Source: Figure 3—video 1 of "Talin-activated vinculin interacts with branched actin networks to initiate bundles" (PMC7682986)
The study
The authors mix purified proteins on glass, without cells, and use light microscopy and cryo-electron tomography to test how full-length vinculin, activated by a talin fragment (VBS1), affects actin filaments and networks made with the Arp2/3 complex.

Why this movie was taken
It is the condition without vinculin, for comparison with a movie that includes activated vinculin. The mix holds 0.9 µM actin (rabbit muscle, part of it Alexa-647 labelled, shown in cyan), 12 nM Arp2/3 complex (bovine, nucleates actin branches) and 80 nM WAVE WA fragment (human, activates Arp2/3). Only actin is fluorescent; the printed label "actin alone" probably means that no vinculin is present. TIRF microscopy in a passivated flow chamber shows only what lies close to the glass. There is one image panel in the centre, with label and clock on the left. The clock runs from 00:00 to 07:25 (min:s), apparently 5 s per distinct frame; many file frames are repeats. Scale bar 4 µm.

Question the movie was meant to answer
How do actin filaments grow and become arranged over time with active Arp2/3 complex and no vinculin?

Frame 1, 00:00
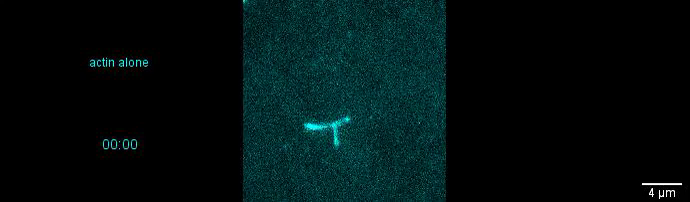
This is a minimal actin network built from purified proteins. Actin monomers add mainly at the fast-growing barbed ends of filaments. The WAVE WA fragment binds monomers and Arp2/3 complex and activates the complex on the side of an existing filament. In other work, the complex then caps the daughter's pointed end and holds it at about 70°, leaving its barbed end free to elongate. Each new filament offers more sites for branching, so growth can become autocatalytic. No capping protein is listed, so barbed ends should keep growing while monomer lasts. With vinculin absent, the movie tests what arrangement branching and elongation produce by themselves.

Assembly has already begun at clock zero. One filament structure about 4–5 µm long carries a side arm of about 2 µm, most likely an Arp2/3 daughter, although a chance overlap cannot be excluded from one frame. The arm stands closer to perpendicular than 70°, perhaps because the filaments bend or tilt. At 0.9 µM actin, published rates suggest roughly 1.5 µm/min, so the arm is probably a minute or more old. One end of the structure is brighter, perhaps where a second filament lies alongside. Polarity is still unknown; growth should reveal the barbed ends.

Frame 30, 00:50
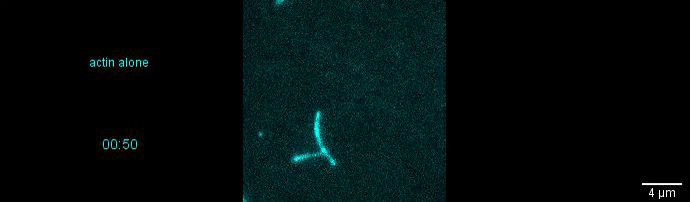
The branched structure elongates at two of its three ends while diffusing freely, which reveals its polarity. The long arm of the mother filament extends from about 2.8 to 3.9 µm and the side arm from about 2.2 to 3 µm. Both gain roughly 1.2–1.3 µm/min, near the barbed-end rate expected here: other TIRF work finds about 9 subunits/s at 1 µM actin (PMC4375888), or roughly 1.5 µm/min. The mother's short arm gains only about 0.2 µm/min, so it probably carries the slow pointed end.

Thermal motion turns the structure through more than 90° and back and forth, yet all three arms stay joined at the same point and in the same order. The chance overlap I left open is therefore unlikely: this is very probably an Arp2/3 branch. The daughter's apparent angle to the mother's growing arm swings between about 45° and 95° as the filaments flex and tilt, but averages about 72°, as a 70° junction should.

The brighter stretch stays about 1.5–3 µm from the junction while a dimmer tip comes to extend past it, supporting growth at that end. No second branch can be resolved yet, so elongation dominates so far.

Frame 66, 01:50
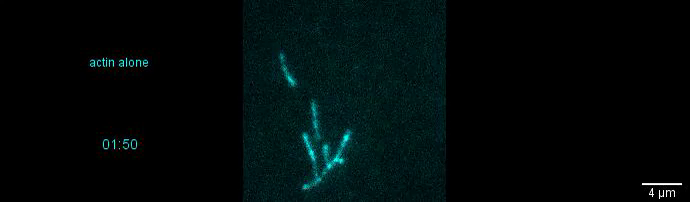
The actin structure moves from a single branch to a small array of branches, while every established barbed end keeps elongating. The mother's long arm reaches about 5.7 µm and the first daughter about 4.7 µm, both near 1.5 µm/min. The mother's short arm stays near 1.5 µm, strengthening its identification as the pointed end.

A second daughter appears as a short stub at 00:55, on the same side of the mother and about 1.8 µm beyond the first. It grows from roughly 1.3 to 2 µm between 01:20 and 01:50, so it probably began at about 00:30, too short at first to resolve. A stub on the opposite side, clear only at 01:50, may be a third.

A free filament meets the network three times without staying. It lies across the first daughter's junction at 01:05 and along the daughter at 01:10, making it look about 5 µm long, and is clear by 01:15. It crosses the daughter's tip at 01:35–01:40 and has left by 01:45. The second daughter's stub also touches the first daughter at 01:00 and 01:10. Even side-by-side contact does not last, as expected without a crosslinker; only the branch junctions persist.

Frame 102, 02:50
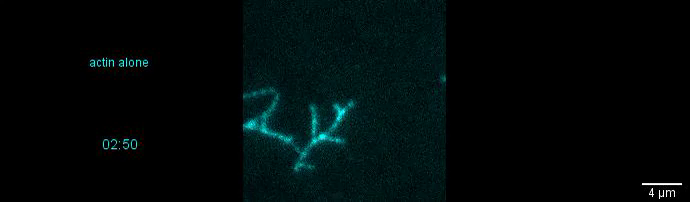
The network is now branching along the whole mother filament while its barbed ends keep growing. The stub opposite the second daughter lengthens from about 1 to 2.3 µm on a fixed junction, confirming it as a third daughter. The second reaches about 3.2 µm. The mother's long arm measures about 7–7.5 µm and the first daughter was already about 6.3 µm at 02:40, so no clear monomer shortage shows yet.

Two more side arms appear from about 02:30 and persist: one near the mother's growing tip, one beside its pointed end. Arp2/3 complex therefore probably uses both newly assembled and older actin.

A free filament keeps changing its contact with the network. It is clear of the first daughter at 02:05–02:10, lies across its tip at 02:15, meets only the tip at 02:20, crosses farther down at 02:30, touches the second daughter at 02:35 and runs partly alongside the first at 02:40. It is clear again at 02:45, then meets the first daughter at 02:50. The shifting contact argues for thermal encounters, though a branch hidden in the overlap remains possible. The sharp hook at 02:50 probably joins two filaments optically, since single actin filaments rarely bend so tightly.

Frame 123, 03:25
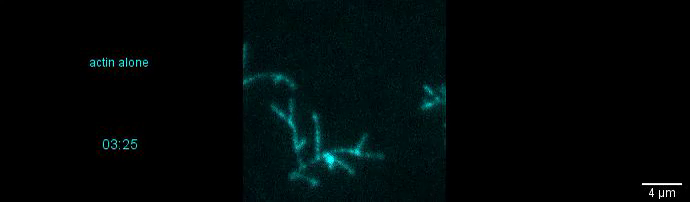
The network now reaches a second generation of branching, as the first daughter becomes a mother itself. When the free filament comes away by 03:05, it is straight, so the hook was indeed an overlap. The daughter keeps two side arms at fixed positions. The outer one was probably the branch I suspected in that overlap, and by 03:25 it has lengthened from about 1.3 to 2 µm, giving the daughter a forked end. The inner one remains a stub of about 1 µm.

The original mother's long arm now measures roughly 8–8.5 µm, the second daughter about 4 µm and the third about 3 µm. The arms near the mother's growing tip and pointed end also lengthen, so monomer still seems sufficient. Actin brightens beside the third daughter's base and sends out a stub by 03:25, probably another branch.

The free filament touches the network again at 03:10–03:15, when the second daughter's tip briefly seems to close a loop with it, then separates. The contacts still do not hold without vinculin.

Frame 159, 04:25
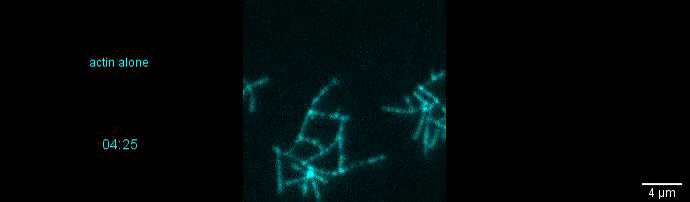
The branched network is now dense enough for its own arms to meet and outline closed loops, while its barbed ends keep growing steadily. In one minute the first daughter's outer branch lengthens from about 2 to 3.7 µm, its inner arm from 1 to 2.5 µm, and the arm near the mother's growing tip from 2 to about 3.4 µm, so monomer still seems sufficient.

The first daughter's two arms reach the second daughter by 03:30 and form a ladder, but probably by overlap rather than bonding. The inner arm is clear of the second daughter at 03:55, meets it at 04:00, is clear again at 04:05, then rejoins it. The outer contact recurs in most frames, yet its crossing point shifts as the filaments flex. The arm near the mother's growing tip touches the second daughter at 03:40, lets go by 03:45 and meets it again by 04:15. Parent junctions keep their order, as Arp2/3 branches should.

Short filaments now radiate from the bright hub at the third daughter's base, which probably holds several closely spaced branches. A neighbouring network, drifting into view, is similarly bushy, so dense branching is not peculiar to this structure.

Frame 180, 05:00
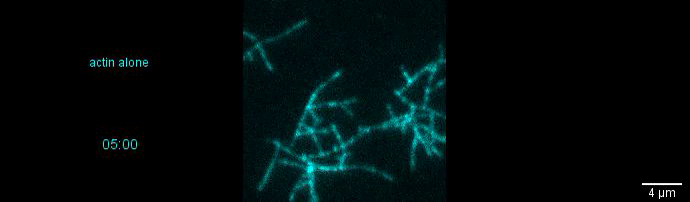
The network keeps branching into later generations while thermal motion undoes and remakes its loops. By 04:30 the arm near the mother's growing tip has swung free of the second daughter, and by 04:40 the second daughter has left the first daughter's outer branch. Both contacts form again by 04:50. The ladder was therefore reversible overlap, as suspected.

That outer branch now carries a short side arm near its end, about 1 µm long and seen in several views. It is probably a third-generation Arp2/3 branch. It seems to change sides as the structure moves, as expected if the parent filament rotates.

Barbed ends still elongate: the mother gains roughly 0.9 µm beyond its last clear branch and the arm there reaches about 4 µm, so growth stays near 1.5 µm/min.

The two networks first touch at 04:50, when the mother's growing tip meets the end of one of the neighbour's lower arms. By 04:55 both ends are free and about 1.5 µm apart. The neighbour's long arm then meets the second daughter's tip instead, making a bridge that persists at 05:00. The brighter stretch suggests overlapping tips. Without a crosslinker, it will probably separate, but two frames cannot show that.

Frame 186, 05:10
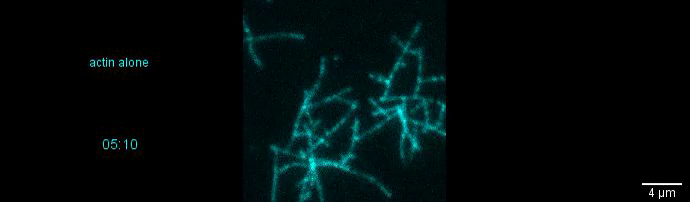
The two networks lose the bridge between them and meet again with a different partner, as expected for flexible actin filaments with no crosslinker. By 05:05 the neighbour's long arm has curved away from the second daughter and ends freely. It is about 5 µm long, so the bridge was two touching tips, as I suspected, and it lasted only 5–10 s. By 05:10 the arm is nearly straight and reaches the side of the arm near the mother's growing tip, a contact that rests on one frame.

The second daughter also changes partner. Its tip meets the arm near the mother's growing tip at 05:05, then the side arm of the first daughter's outer branch at 05:10. Near the mother's pointed end, two arms close a triangle at their tips and then cross elsewhere. The branch junctions hold while these contacts shift, so Arp2/3 probably provides the only lasting connections here. At about 1.5 µm/min, 10 s adds only about 0.25 µm, too little to separate from this bending.

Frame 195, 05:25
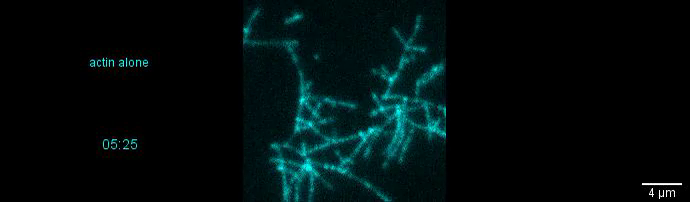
The two networks keep colliding and separating, and even filaments that look gathered together prove unbound. By 05:15 the neighbour's long arm has left the side of the arm near the mother's growing tip, and by 05:20 both end freely. That contact therefore lasted under 10 s.

The clearest sign of missing crosslinks is in the neighbour, where arms crowded together at 05:10 spread by 05:20 into several nearly parallel filaments, then crowd again by 05:25. Probably they are Arp2/3 daughters on the same side of one parent, brushing by thermal motion rather than bundling.

The second daughter touches the end of the first daughter's outer branch at 05:20, then swings away. By 05:25 it meets the arm near the mother's growing tip and the neighbour's arms, re-forming a bridge. The first daughter's tip also reaches a third structure's filament. Both contacts rest on one frame.

A stub near the end of the arm at the mother's growing tip, clearest at 05:20, may be another branch.

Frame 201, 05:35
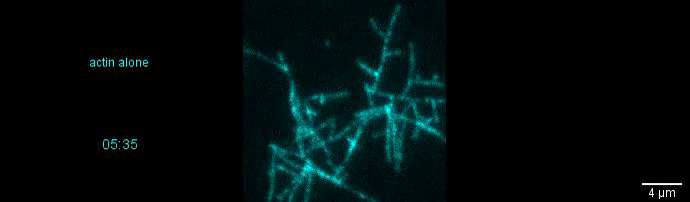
The two networks stay in contact for at least 10 s, slightly longer than their earlier bridge, but the link keeps changing shape, so it is probably overlap rather than bonding. At 05:30 the second daughter bows between the hub and the contact while the neighbour's arm curves to meet it. By 05:35 both look straighter, and a broader, brighter stretch suggests arms lying side by side. Three frames cannot exclude brief entanglement or weak sticking.

Elsewhere, contacts stay loose. The first daughter's tip still meets the third structure's filament, but a free end now projects past the crossing, forming a fork that could be mistaken for an Arp2/3 branch. One of the neighbour's side filaments reaches its upper arm at 05:30 and is clear by 05:35. The neighbour's crowded parallel arms separate again.

The arm near the mother's growing tip keeps a bright node bearing short stubs, supporting the branch suspected there. Growth over 10 s is too small to measure.

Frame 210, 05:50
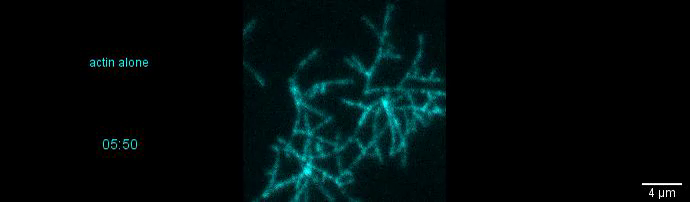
The networks keep exchanging partners by thermal motion, and the bridge around the second daughter opens and reforms. At 05:40 the neighbour's thickened arm ends freely, while the second daughter still reaches toward the neighbour's hub. At 05:45 the first daughter's outer branch bows across to that arm, but by 05:50 its tip is free again, so this contact lasted under 10 s. The neighbour's arm then shows two diverging ends, so the broad stretch I read as arms from the two networks probably included the neighbour's own branch.

The third structure's filament leaves the first daughter by 05:45, confirming that the fork there was overlap. The neighbour's parallel arms bend together, fan out, then partly gather again, still unbundled.

By 05:50 the first daughter's end is sharply angled, perhaps a flexed tip or an unresolved branch. The mother's long filament swings away from the neighbour and runs out of the imaged area, so its far end cannot be followed; nothing suggests breakage. Near the base of its last arm, short filaments close a small loop, probably by overlap.

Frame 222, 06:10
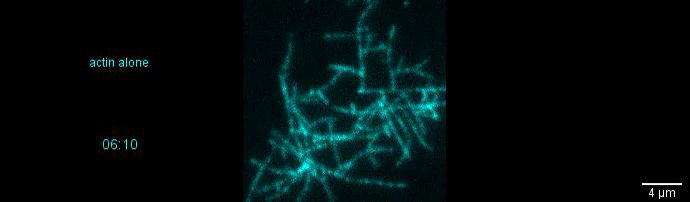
The mother's barbed end keeps growing. At 05:55–06:05 its filament still runs out of the imaged area, but by 06:10 it has swung back, nearly straight and with a free tip about 10.3 µm beyond the hub. It has gained roughly 4.8 µm since 03:25, about 1.7 µm/min, so neither breakage nor clear slowing occurred while the end was out of sight.

The first daughter's sharp end was flexure, since it straightens by 06:00. The side arm on its outer branch now measures about 1.6–1.8 µm, supporting a third-generation branch. The arm near the mother's growing tip shows side arms through several changes of shape, so it branches too.

The outer branch meets a neighbouring side arm at 06:00 and still does at 06:10. The networks' arms also align in a bright stretch at 06:10, too briefly to call bundling. Meanwhile the neighbour's gathered arms fan into separate, nearly parallel filaments, as expected for Arp2/3 daughters on one parent without a crosslinker.

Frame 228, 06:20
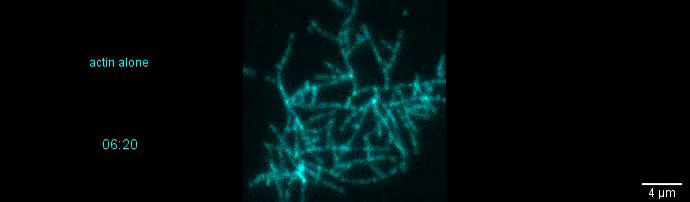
The two networks now interlock more densely, but their contacts still come and go with thermal bending. The bright stretch of aligned arms at 06:10 breaks into separate filaments by 06:15, so it was overlap rather than bundling. The mother's long filament, nearly straight at 06:10, bows into a wide arc by 06:20, and its tip reaches the ends of the neighbour's parallel arms. This closes a large loop, so far in one frame. Those arms crowd together at 06:15 and spread again by 06:20.

The neighbour's upper filaments distinguish branch from contact. One daughter swings from nearly perpendicular to a narrow Y while its base stays put, probably by bending and rotation of its parent out of the imaging plane. A rung beside it instead shifts its crossing by about 2 µm, to the other filament's tip, as an unbound overlap can.

The first daughter's branches still meet the neighbour's side arms, but in a changed arrangement. Weak sticking cannot be excluded there. Growth over 10 s is too small to measure.

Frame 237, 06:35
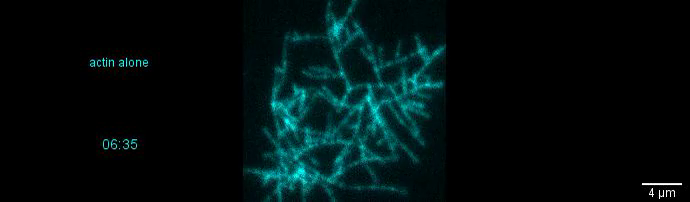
The networks' larger loops reopen while branch junctions hold, again pointing to contacts made by thermal bending. The loop closed at 06:20 is gone by 06:25: the mother's long filament has left the neighbour's parallel arms and ends freely. It swings nearly straight by 06:30 and measures about 10.5–11 µm beyond the hub at 06:35, consistent with continued growth, although 15 s should add only about 0.4 µm.

One rung between the networks comes apart instructively. By 06:25 its neighbour-side part is a separate arm of about 3 µm, and by 06:30 this arm has pivoted about its base, keeping a similar length. The rung was therefore probably two overlapping arms, one a fixed Arp2/3 daughter.

The neighbour's parallel arms crowd at 06:25, then fan out by 06:30–06:35, still unbundled. Other filaments spanning the gap at 06:30 have moved apart by 06:35. A new right-angled corner then appears where two previously free tips meet, probably another overlap, though only one frame shows it.

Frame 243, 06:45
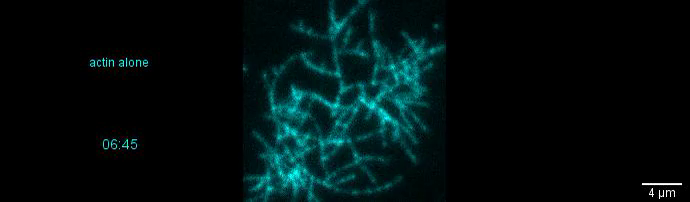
Flexible arms keep swapping partners while their branched cores stay intact. The right-angled corner at 06:35 opens by 06:40, when the neighbour's arm swings away from the other network's upright arm and ends freely. It was therefore an overlap lasting under 10 s. That upright arm then arcs over to the next neighbour arm. The new contact persists at 06:45 but shifts from a broad side-by-side stretch to a meeting near the tips, so binding is not needed to explain it.

In the neighbour, a bright stretch about 3–4 µm long stays recognisable at all three times while turning toward the other arms. It probably carries closely spaced Arp2/3 daughters, because side arms remain beside it, but temporary filament alignment cannot be excluded. The arms beyond it still spread and crowd without forming a stable bundle.

The mother's long filament straightens, then bows, its tip free. It spans roughly 11–11.5 µm from the hub, consistent with continued growth, but 10 s is too short to measure it.

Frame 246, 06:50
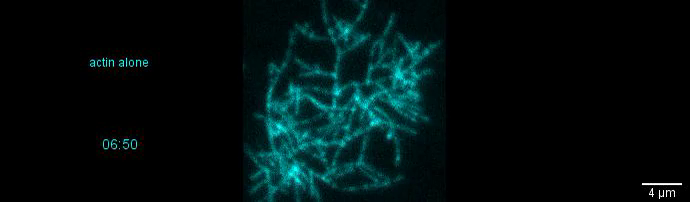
Thermal bending opens the arched contact between the two networks within 5 s, while the junctions beneath it hold. The upright arm straightens away from the neighbour's side arm, leaving that arm free, and now reaches the next neighbour arm instead. The earlier contact was therefore reversible, lasting about 5–10 s, and the new one rests on one frame.

The released side arm now looks forked, with two prongs of about 2 µm diverging roughly 1.7 µm from its base. Elongation could add only about 0.1 µm in this time, so the second prong probably lay along the arm unresolved. It may be an Arp2/3 daughter or an overlapping filament. Opposite it, another side arm tilts from nearly perpendicular to a sharper angle with its base in place, as a flexing branch would.

The mother's long filament now meets a branched arm near its tip, closing a narrow loop. Nearby, the neighbour's elongated bright stretch and parallel arms lose their alignment, so some of that brightness was probably temporary overlap.

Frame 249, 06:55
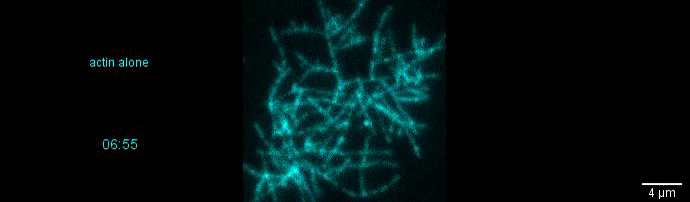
The two networks partly disengage as their long arms bend, another sign that nothing binds them firmly. The long diagonal link between them at 06:50, which ended at a bright node on the neighbour's lower side, is gone by 06:55, leaving a gap there. The mother's long filament bows up to about 3 µm from the branched arm it met near its tip, and the main ends of both are free, so the narrow loop lasted under 10 s. A side arm now spans the bow and meets the middle of the mother instead, a new contact seen in one frame. The mother has reached about 11.7 µm along its curve, still growing.

In the neighbour, some of the parallel arms gather into a straight bright stretch about 3–4 µm long. This is probably another temporary alignment of daughters rather than a bundle, though one frame cannot separate the two. The bright cluster beside it opens into a small ring, suggesting that it held several overlapping filaments.

The forked side arm still seems forked at a similar distance from its base, with its prongs wider apart. That modestly favours an Arp2/3 daughter over chance overlap.

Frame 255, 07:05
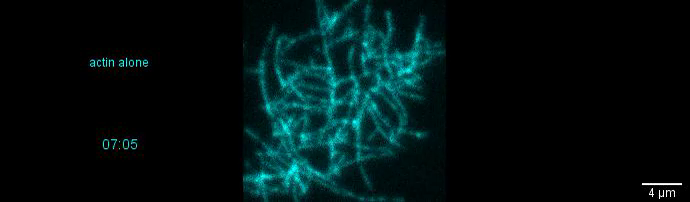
Thermal bending takes apart the neighbour's straight bright stretch, confirming that it was a temporary alignment rather than a bundle. By 07:00 it has opened into several separate, roughly parallel filaments. By 07:05 the outer one bows widely while the inner ones fan apart, yet all still converge near the same core, as Arp2/3 daughters would.

On the facing sides of the networks, a line that looked continuous at 06:55 separates into two arms, curving almost parallel by 07:05. One keeps a small fork about 3.5–4 µm from its base throughout, favouring a real branch. Beside them, the neighbour's side arms now form a ladder of closely spaced rungs, too crowded to follow the earlier forked arm.

The gap noted at 06:55 was probably partly optical: the upright filament there now runs on from the bright node, so its middle may have left the TIRF layer. The mother's long filament swings clear again, spanning at least 11 µm. Growth over 10 s is unmeasurable.

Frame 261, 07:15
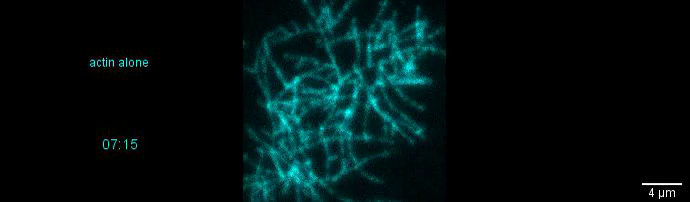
Thermal bending still rearranges the networks, while persistent side arms support branch junctions as the only lasting connections. The neighbour's arms, curved and partly looped at 07:05, splay by 07:10 and by 07:15 form separate, gently curved filaments with free ends, still converging on the same core. One stretch there stays bright at 07:10–07:15, perhaps an aligned pair, too briefly to call a bundle. A long arm from below reaches this fan at 07:10 and is clear by 07:15.

Between the networks, the upper rung swings loose and ends freely about 5 µm from the upright filament, so it was probably a daughter merely crossing the other arm. The two almost parallel arms meet near their tips by 07:15, but the small fork stays about 3.8 µm from its base, strengthening its identity as a branch.

Short teeth of about 1 µm along the upper filament at 07:10, some still visible at 07:15, are probably young Arp2/3 daughters, suggesting that branching continues. The mother's far end has bent out of view.

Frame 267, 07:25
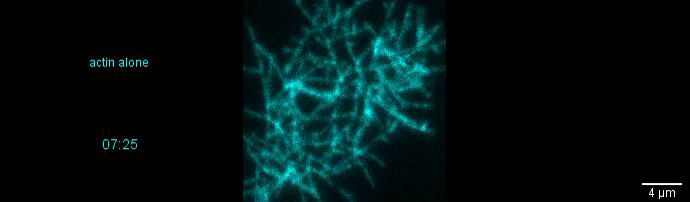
The actin network ends the movie dense and branched but unbundled, its arms still aligning and parting by thermal motion. In the neighbour, a straight bright stretch splays into a wedge of filaments by 07:20. The fan's outer arms still run separately then, but gather into one thick line by 07:25, most likely another alignment.

Contacts remain reversible. The corner above the networks' facing sides opens by 07:20, freeing a long arm from the toothed filament, and the gap widens by 07:25. A loop closed below the fan at 07:20 loosens within 5 s, although a faint link may remain. Two facing arms instead merge into a bright stretch about 4.5 µm long, so far in one frame.

By contrast, a fork at the lower edge keeps its junction while both prongs swing, and the short teeth persist, supporting Arp2/3 branches. Over the movie, elongation and repeated branching turned one branched filament into crowded, interpenetrating networks; without vinculin, crowding alone produced no clearly lasting bundles.

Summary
Purified actin builds a branched network as the WAVE WA fragment activates Arp2/3 complex. Daughters form on existing filaments, and their free barbed ends elongate. At 00:00 one mother carries one side arm, at an apparent angle averaging about 72°. Both grow at about 1.2–1.6 µm/min, while the mother's probable pointed end stays almost static. A second daughter is visible as a stub at 00:55. By 02:50 branches line both older and newer parts of the mother, by 03:25 the first daughter branches too, and by about 05:00 a probable third generation appears. Short filaments radiate from a dense hub by 04:25, as a similar neighbouring network drifts in.

From 04:50 the two networks meet. Their arms touch, align and part under thermal bending, mostly within 5–10 s, while traceable branch junctions hold. By 07:25 the networks interpenetrate as a crowded mesh. Bright alignments followed long enough usually splay open, so no clearly lasting bundle forms.

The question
Without vinculin, filaments elongate from barbed ends and become arranged by repeated side branching into bushy networks that overlap without stable bundling. The movie answers clearly for growth and branching: 00:00–00:50 shows polarity, 00:55–03:25 new branches and generations, and 04:25 the radiating network. For bundling the answer is partial. A free filament lies along a daughter at 01:10 and leaves by 01:15, ladders and bridges come apart at 04:30–05:05, and straight bright stretches splay at 07:00–07:05 and 07:20, but alignments first seen at 07:25 cannot be followed. Late crowding, 5 s sampling and the thin TIRF layer hide individual filaments. The companion movie with vinculin shows the contrast: its actin pattern still resembles itself 30 s later (correlation about 0.5–0.9, against 0.1 or less here), and thick lines persist. Whole-network drift and attachment to the glass also affect that comparison.

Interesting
1. The first daughter's junction persists from 00:00 for at least four minutes, with no detachment recognised. Debranching may be slow here. In other work, branches pulled with about 1 pN dissociated at no more than about 0.005 per second without the debranching protein GMF (PMC10816697). I am fairly confident about this junction, but not about a rate. Labelled Arp2/3 complex and longer imaging of many sparse branches would measure it.

2. Branches cluster at the hub beside the third daughter's base and in the neighbour's core. This could reflect locally favoured nucleation, or simply older actin having had more time to branch. I am moderately sure of the clustering, but not the cause. Comparing branch spacing with a random, age-corrected model, with labelled Arp2/3 complex and WA, would test it.

3. The mother's barbed end does not slow although the number of ends multiplies. Measured from the hub it reaches about 5.5 µm at 03:25, 8.8 µm at 05:05 and 11.7 µm at 06:55, near 1.7 µm/min throughout. That matches about 9 subunits/s (roughly 1.5 µm/min) reported at 1 µM actin (PMC4375888), so local monomer probably remains sufficient. This is one filament, and its last half minute is not measurable. Per-end rates at several actin concentrations, alongside bulk polymer assays, would show when depletion begins.

